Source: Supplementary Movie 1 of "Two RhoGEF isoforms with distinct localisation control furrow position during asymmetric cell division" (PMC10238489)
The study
The authors film living neuroblasts (neural stem cells) in dissected, lightly squashed central nervous systems of third-instar Drosophila larvae. These cells divide asymmetrically into a large neuroblast and a smaller ganglion mother cell. The study tests how Pebble (Pbl), the activator of the small GTPase Rho1, acts during cytokinesis.

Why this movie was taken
It compares a wild-type neuroblast (left, WT) with one homozygous for pblMS, a partial loss-of-function (hypomorph) allele of pbl (right). Both express Sqh::GFP, which reports non-muscle myosin II. The display is inverted grey: darker means more signal. Each frame is a maximum projection from a spinning-disk confocal stack (0.5 µm steps). Frames are 20 s apart. The clock (min:sec) starts at anaphase onset, when sister chromatids begin to separate, and runs from 00:00 to 08:00. Scale bars 5 µm.

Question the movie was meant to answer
Where is myosin in the cell over the course of division, and does its distribution or the cell's shape differ between wild type and pblMS?

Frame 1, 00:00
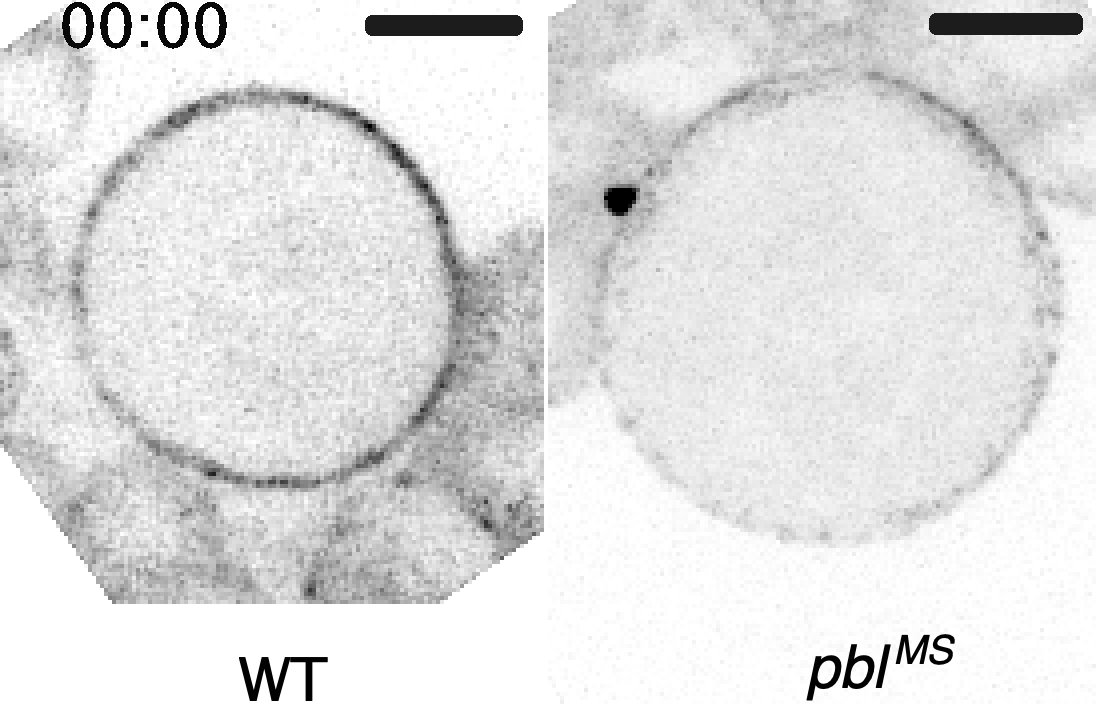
Each neuroblast is a stem cell about to divide unequally, renewing itself and budding off a smaller ganglion mother cell. The force comes from non-muscle myosin II, reported here by Sqh::GFP, pulling on cortical actin beneath the membrane. From other work, Pebble (the fly Ect2) activates Rho1 at the cell equator in anaphase. Rho1 then acts through Rok, which activates myosin, and through the formin Diaphanous, which builds actin filaments, to assemble a contractile ring. In wild-type neuroblasts, myosin also leaves the apical pole before the basal one, letting the apical side expand and placing the furrow nearer the basal pole. Weakening Pebble tests how much of this redistribution and constriction depends on it.

At anaphase onset, both cells are still round and neither has a furrow, as expected of a mitotic cortex under fairly even tension. Wild-type myosin lines nearly the whole cortex, somewhat unevenly, with little in the cytoplasm. The pblMS cortex carries a fainter, more broken myosin layer, possibly because less is recruited, though expression or display scaling could differ. The mutant is also larger, roughly 15 versus 12 µm across, but one cell cannot tie that to genotype. The intense spot at its edge may be an old midbody remnant.

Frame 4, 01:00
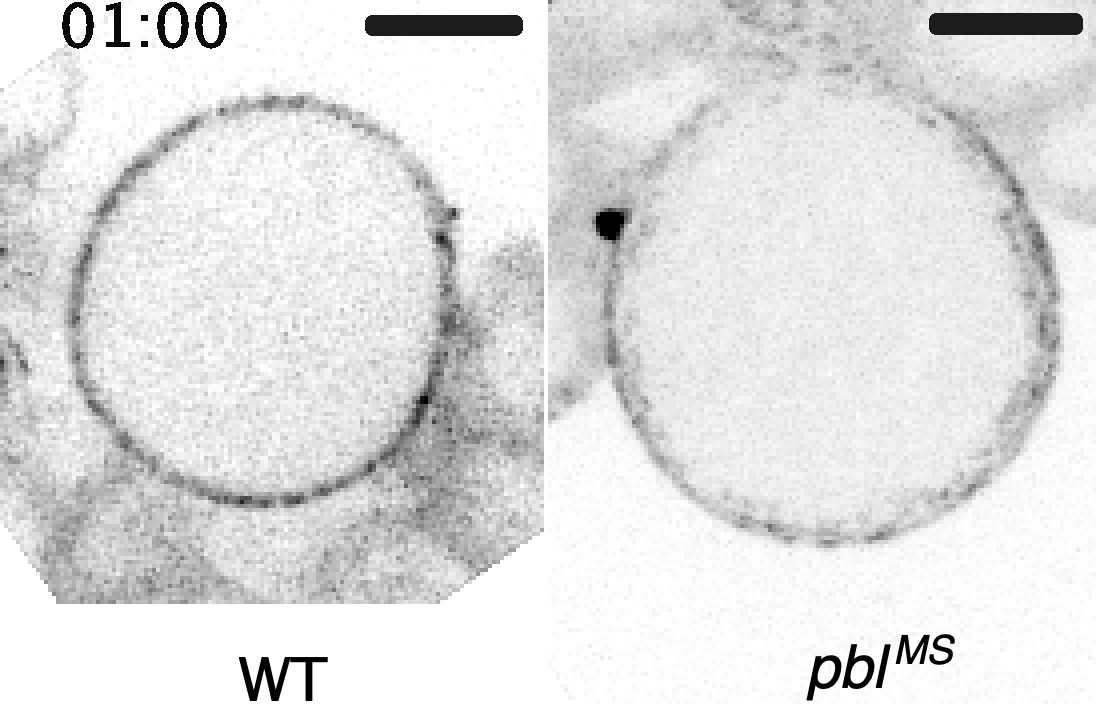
Both neuroblasts are starting to redistribute cortical myosin, but neither has built a ring or begun to furrow. In wild type, myosin weakens along the upper right arc, where it was strongest at anaphase onset, and strengthens along the left side. That local loss may be the start of polar clearing, which in other neuroblasts begins apically. The apical-basal axis is unmarked, however, so this arc cannot yet be called apical. The wild-type cell flattens slightly there but stays nearly round.

The pblMS neuroblast, despite weakened Pebble, gains myosin along both flanks and its lower cortex, mostly in the last 20 seconds, while its upper cortex becomes faint and indistinct. Its weak signal at onset was therefore not a fixed limit on recruitment. Residual Pebble or Pebble-independent inputs could drive this gain. The fading could be polar release too, though tissue overlapping that edge blurs the reading.

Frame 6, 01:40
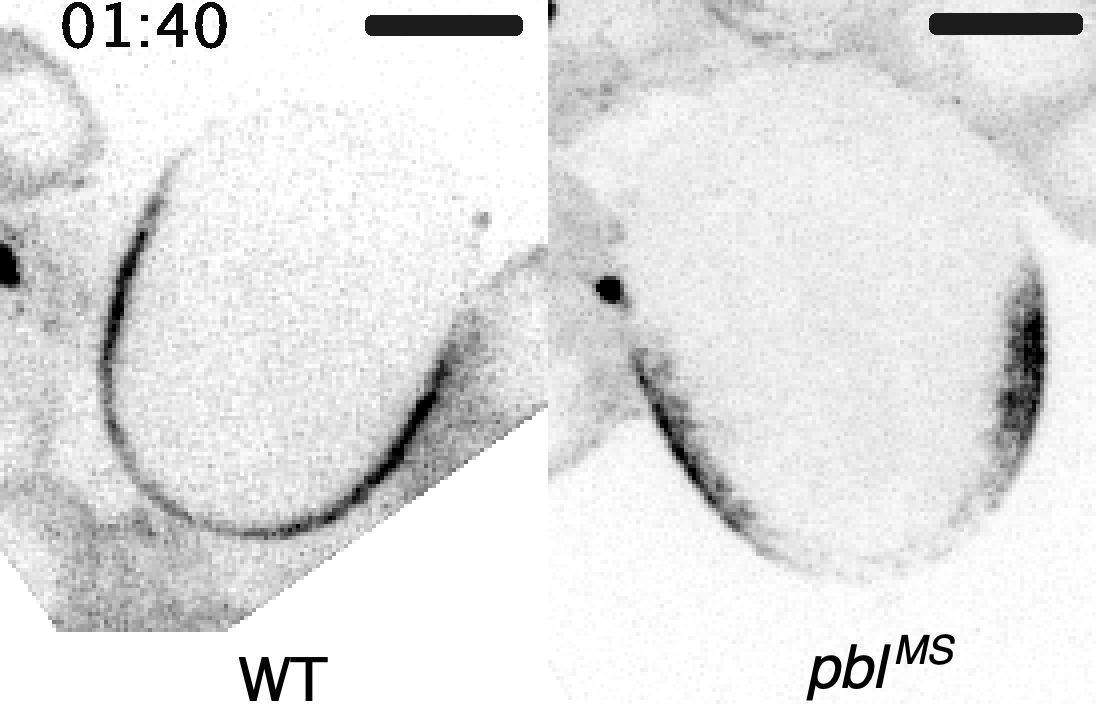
Both neuroblasts are now breaking cortical symmetry, releasing myosin from one pole and concentrating it along the flanks. In wild type, loss spreads from the upper right arc until the whole upper pole is nearly bare. Myosin thickens on both flanks but remains continuous around the opposite pole, and the cell elongates. This order matches apical-first clearing in other neuroblasts, so the bare pole is probably apical. The retreating myosin edge suggests cortical flow toward the equator, though local release and recruitment could look the same.

The pblMS neuroblast also clears its upper pole, supporting polar release as the cause of the earlier fading. By 01:40 its lower pole has thinned too, leaving two broad flank bands, probably a wide equatorial belt seen side-on. Its bare upper side is broad and its lower side tapers, but neither cell has a furrow. Weakened Pebble therefore still permits polar clearing and equatorial enrichment; the mutant's second pole even clears sooner here.

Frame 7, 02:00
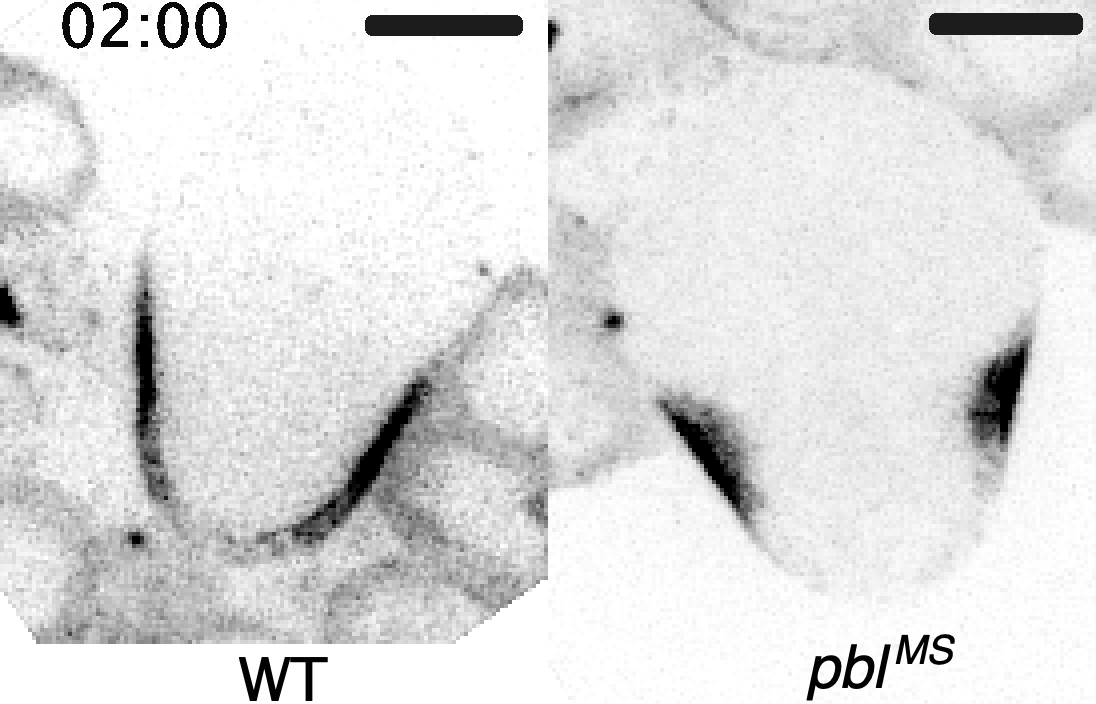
Both neuroblasts are turning broad flank myosin into a tighter equatorial belt that is starting to bear on cell shape. In wild type, the second, probably basal, pole is now releasing myosin: the continuous layer there has broken into faint patches, first on the left, while a tail still trails from the right band. Both remaining bands darken and the flanks straighten, which suggests that equatorial tension is beginning to resist the outward push of the softened poles. The bare pole is too faint to measure its expansion.

The pblMS neuroblast compacts faster here. Its bands shorten from roughly 7–8 to 5 µm and intensify, and the flanks flatten into shallow shoulders between a broad upper domain and a narrower lower one, an incipient furrow. Cortical flow or local Rho1-driven recruitment could concentrate myosin this way. Residual Pebble evidently suffices to start the process, and the mutant's earlier second-pole clearing was a lead of only tens of seconds.

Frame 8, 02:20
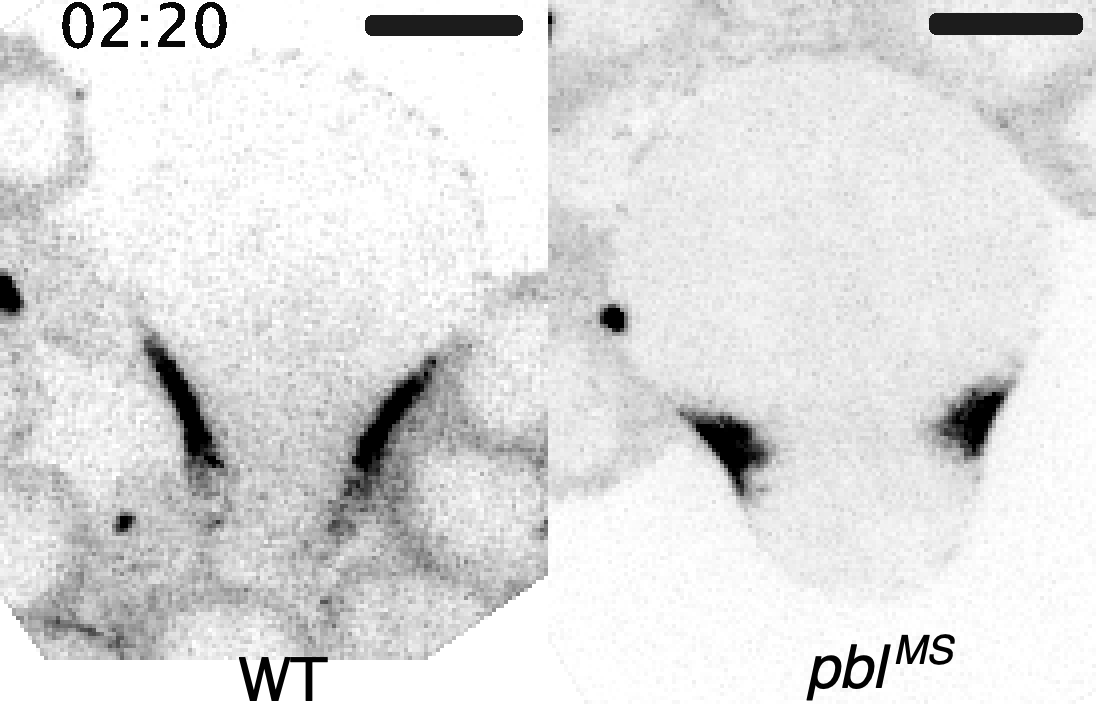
Both neuroblasts are now converting the myosin belt into constriction. In wild type, the probable basal pole has lost its remaining continuous myosin layer, leaving faint trails below bands that have shortened to roughly 4–4.5 µm. The left flank swings from nearly vertical to inward-sloping, and the bands converge toward the probable basal side, about 9 µm apart at their upper ends but just over 4 µm at their lower ends. This funnel shows furrowing starting off-centre, beneath a large, nearly myosin-free dome. Contractile tension and the softened, expanding apical cortex probably act together, though expansion is hard to measure on that faint outline.

The pblMS belt also compacts, from about 5 to 4 µm, into wedges beside a deepening shoulder. Its dense core, roughly 3 µm long, is narrower than wild type's although the cell is larger, as reported for other pbl-mutant neuroblasts (PMC5569077). Early ingression is therefore not blocked by weakened Pebble. The wedges' inward spread may be belt seen obliquely in projection, so it need not mean thicker cortex. The second-pole clearing lead has now nearly closed.

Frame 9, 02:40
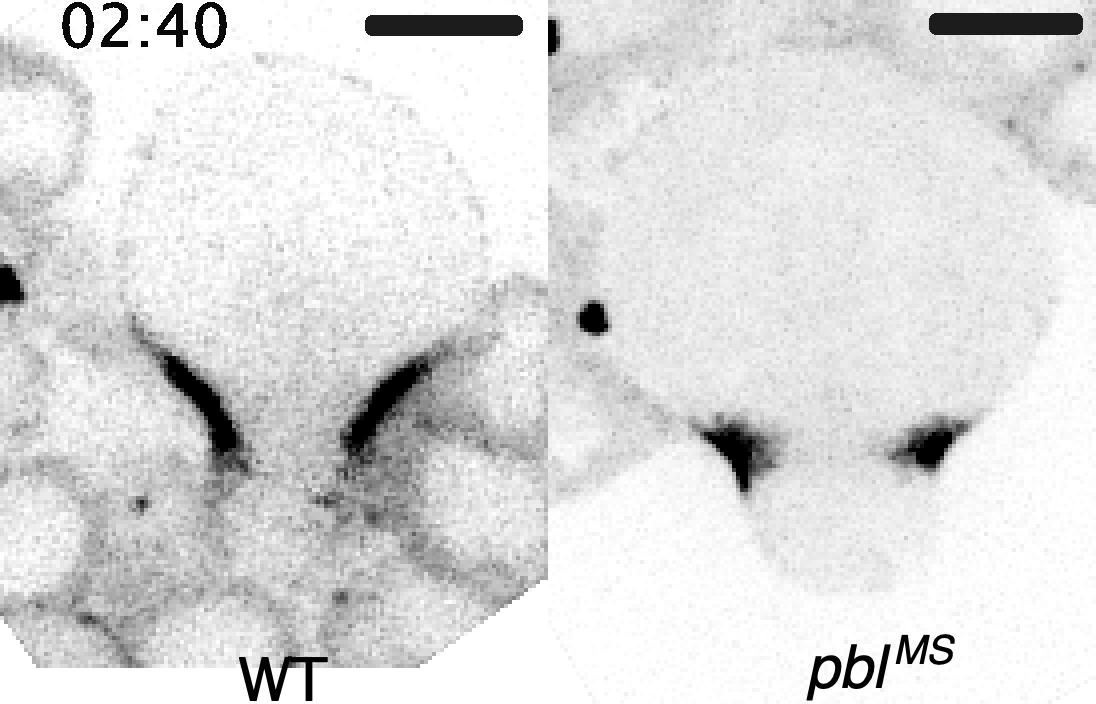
Both neuroblasts are now ingressing, and the pblMS furrow draws in further than wild type's over this interval. In wild type, the myosin belt compacts only slightly more, its dense core staying near 4 µm along each flank. Its basal-side ends close from roughly 4.1 to 3.1 µm apart, and the straight left band bends into a curve. Faint myosin tails on the dome side mark the belt's trailing edge, consistent with flow toward the furrow, though local dissociation would also leave them.

In pblMS, the neck narrows from roughly 8.3 to 6.5 µm and its shoulder sharpens, so residual Pebble still supports active contraction. Meanwhile the lower lobe shrinks in width and the dome bulges sideways, carrying the bright spot at its edge outward. Constriction is probably squeezing cytoplasm into the softer, myosin-poor future neuroblast, which enhances size asymmetry. Projection prevents a volume measurement, and the wild-type lobe is too obscured by neighbours to compare.

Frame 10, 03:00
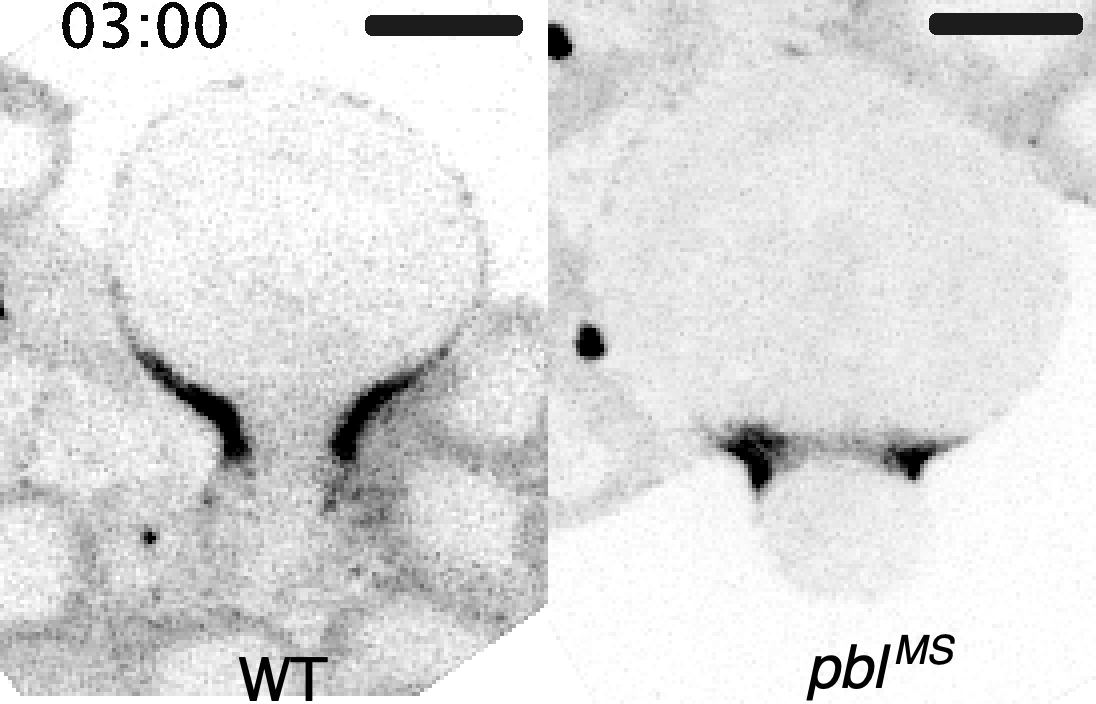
Both neuroblasts keep constricting, but their myosin distributions begin to differ. In wild type, the gap between the belt's inner edges narrows from about 3.1 to 2.6 µm, and each band bends into an elbow, its basal part now running along a short neck. Compaction has stopped: the dome-side ends stretch into thinner, tapering arms, and the belt's core stays about 4 µm long. A thin myosin layer also becomes clearer along the dome flanks, with small patches at the pole. Myosin is probably spreading outward from the furrow; in other neuroblasts, photoconverted ring myosin supplies most of this efflux (PMC5569077). New recruitment or a focus shift could contribute. Either source would stiffen the expanded dome, which looks rounder.

In pblMS, the neck narrows from about 6.5 to 5.3 µm, so its wider ring closes faster in absolute terms but by a similar fraction. The small lobe rounds into a bud, and a faint myosin line now links the wedges, probably the ring's near or far side in projection. Its dome rim gains no comparable myosin.

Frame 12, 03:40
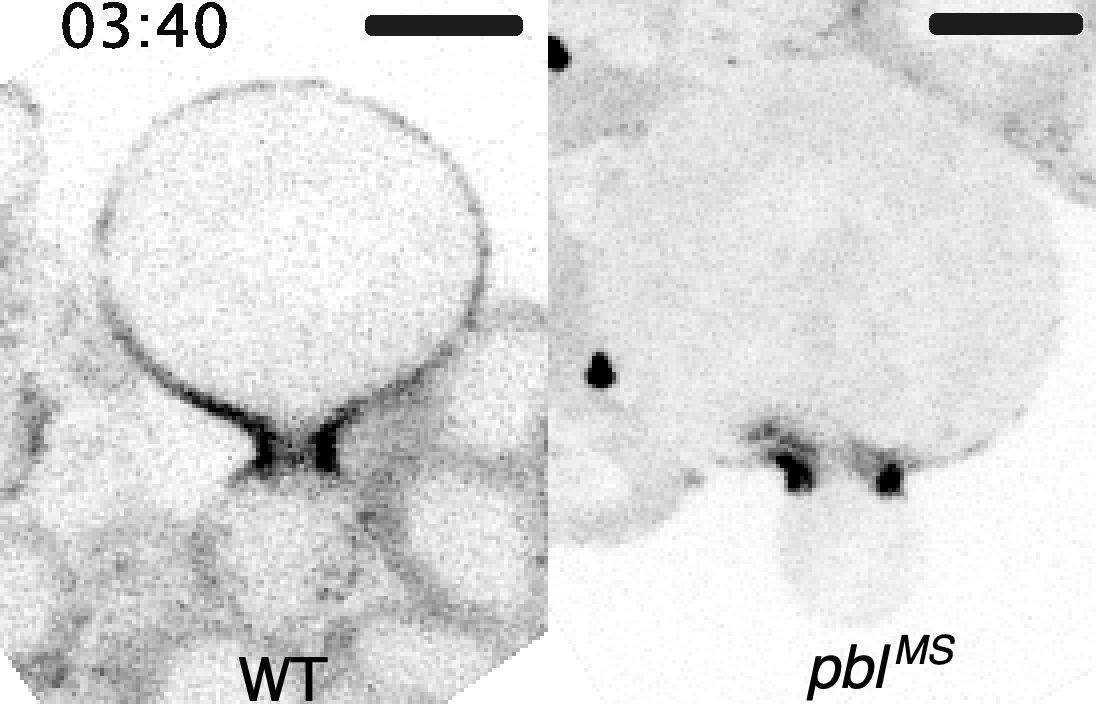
Both neuroblasts keep closing their rings, but only wild type is also rebuilding myosin across the cortex of the future neuroblast. The wild-type ring's inner gap halves, from about 2.6 to 1.2 µm, and its dark core shortens into a collar around the neck. Meanwhile the arms thin and lengthen, and the patchy dome layer becomes a continuous rim around the pole, strongest beside the furrow. The polar rim more than doubles in signal while the cytoplasm barely changes, which makes a focus shift unlikely. The gradient suggests myosin moving outward from the ring, reversing the earlier flow, but faint patches had already appeared at the pole, so local recruitment probably contributes. Renewed cortical tension would hold the dome round and resist pressure from the closing furrow.

The pblMS ring's inner gap narrows from about 3.6 to 2.1 µm, so constriction is not slower here. Its myosin condenses into compact spots with only short, faint trails, and most of the dome stays bare. Weakened Pebble may therefore limit this spread more than ring closure, as in other pbl-mutant neuroblasts, two-thirds of which show no efflux (PMC5569077). One cell cannot establish that.

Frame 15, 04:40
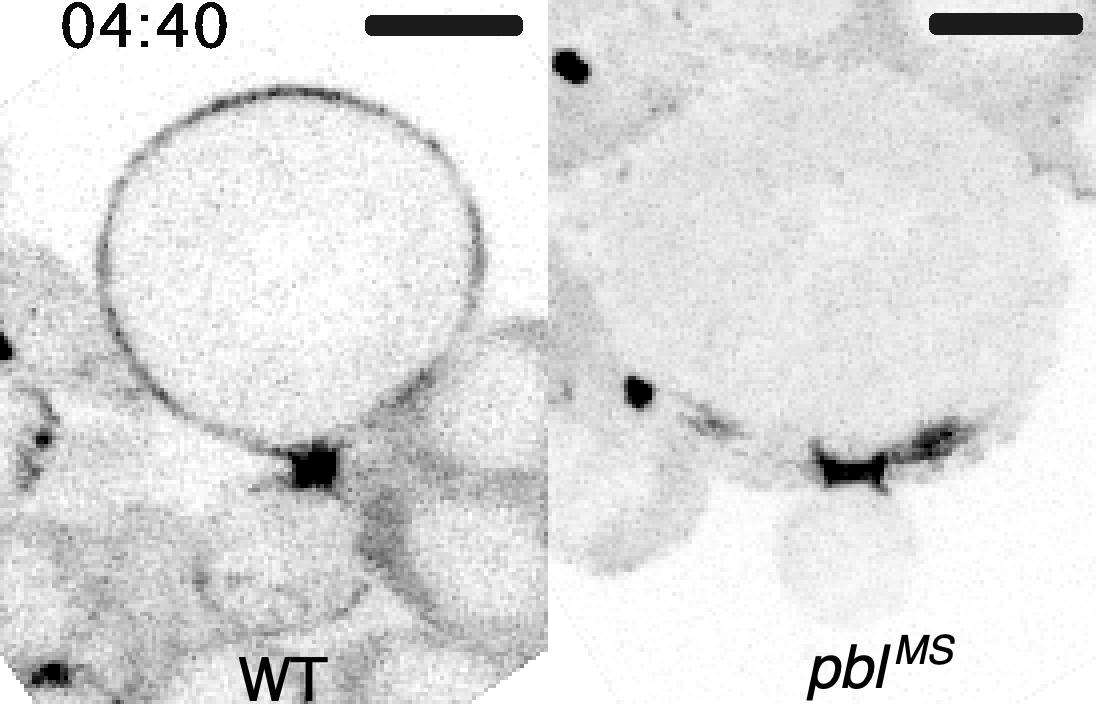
Wild type has essentially closed its ring and is finishing an even myosin cortex around the future neuroblast, while pblMS lags in closure and rebuilds cortex only in patches. The wild-type ring becomes a single compact mass about 1.8 µm wide by 04:20 and 1.5 µm by 04:40. Its arms beside the neck thin as the far pole roughly triples in signal, reversing the 03:40 gradient and leaving the dome nearly circular. That sequence supports myosin moving from ring to pole, though local turnover could contribute. Faint patches also line the ganglion mother cell's rim, so both daughters probably receive myosin. The dense mass probably marks the forming midbody; abscission cannot be judged.

The pblMS ring narrows from roughly 3.6 to 2 µm across its outer edges and merges into a bar, so it now lags slightly. Myosin does leave or accumulate outside it: a thin layer spreads along the nearby dome by 04:20, then gathers into separate clumps. The spread is therefore not abolished, but delayed and uneven, and the bud gains no rim. The faint dome edge bulges past these clumps, perhaps a locally weak cortex yielding to pressure, although projection overlap could mimic this.

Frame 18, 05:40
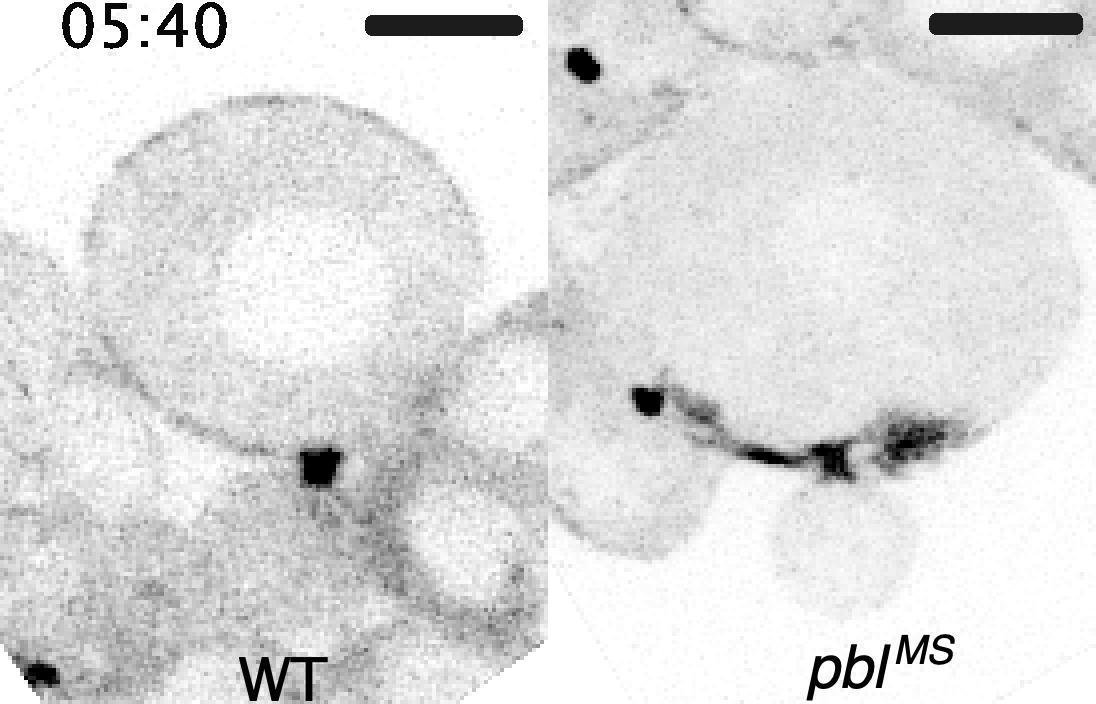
Wild type is returning toward interphase, while the pblMS neuroblast catches up in ring closure. In wild type, the even myosin layer fades around the whole dome between 05:00 and 05:40 as cytoplasmic Sqh::GFP more than doubles, so myosin is probably dissociating into the cytoplasm. A clear nucleus about 5.4 µm wide appears, consistent with a reformed envelope excluding myosin. Elsewhere, cortical myosin leaves as nuclear import resumes, probably because Pebble is sequestered in the nucleus (PMC5569077). The dome keeps its width, so falling tension has not visibly spread it. The dense midbody-like mass persists. The complete myosin rim was therefore transient.

The pblMS ring narrows from about 2 to 1.2 µm, reaching by 05:20 the 1.5 µm that wild type reached at 04:40 and matching it by 05:40. Weakened Pebble therefore goes with only a brief lag. Beside the neck, a thin layer thickens into a dense band on one flank and joins a nearby clump, while the dome edge there draws inward, suggesting local contraction of the earlier bulge. The opposite clump spreads, but the far dome stays bare and cytoplasmic myosin does not rise. Its nuclear clearing is only faint by 05:40, so mitotic exit may also lag.

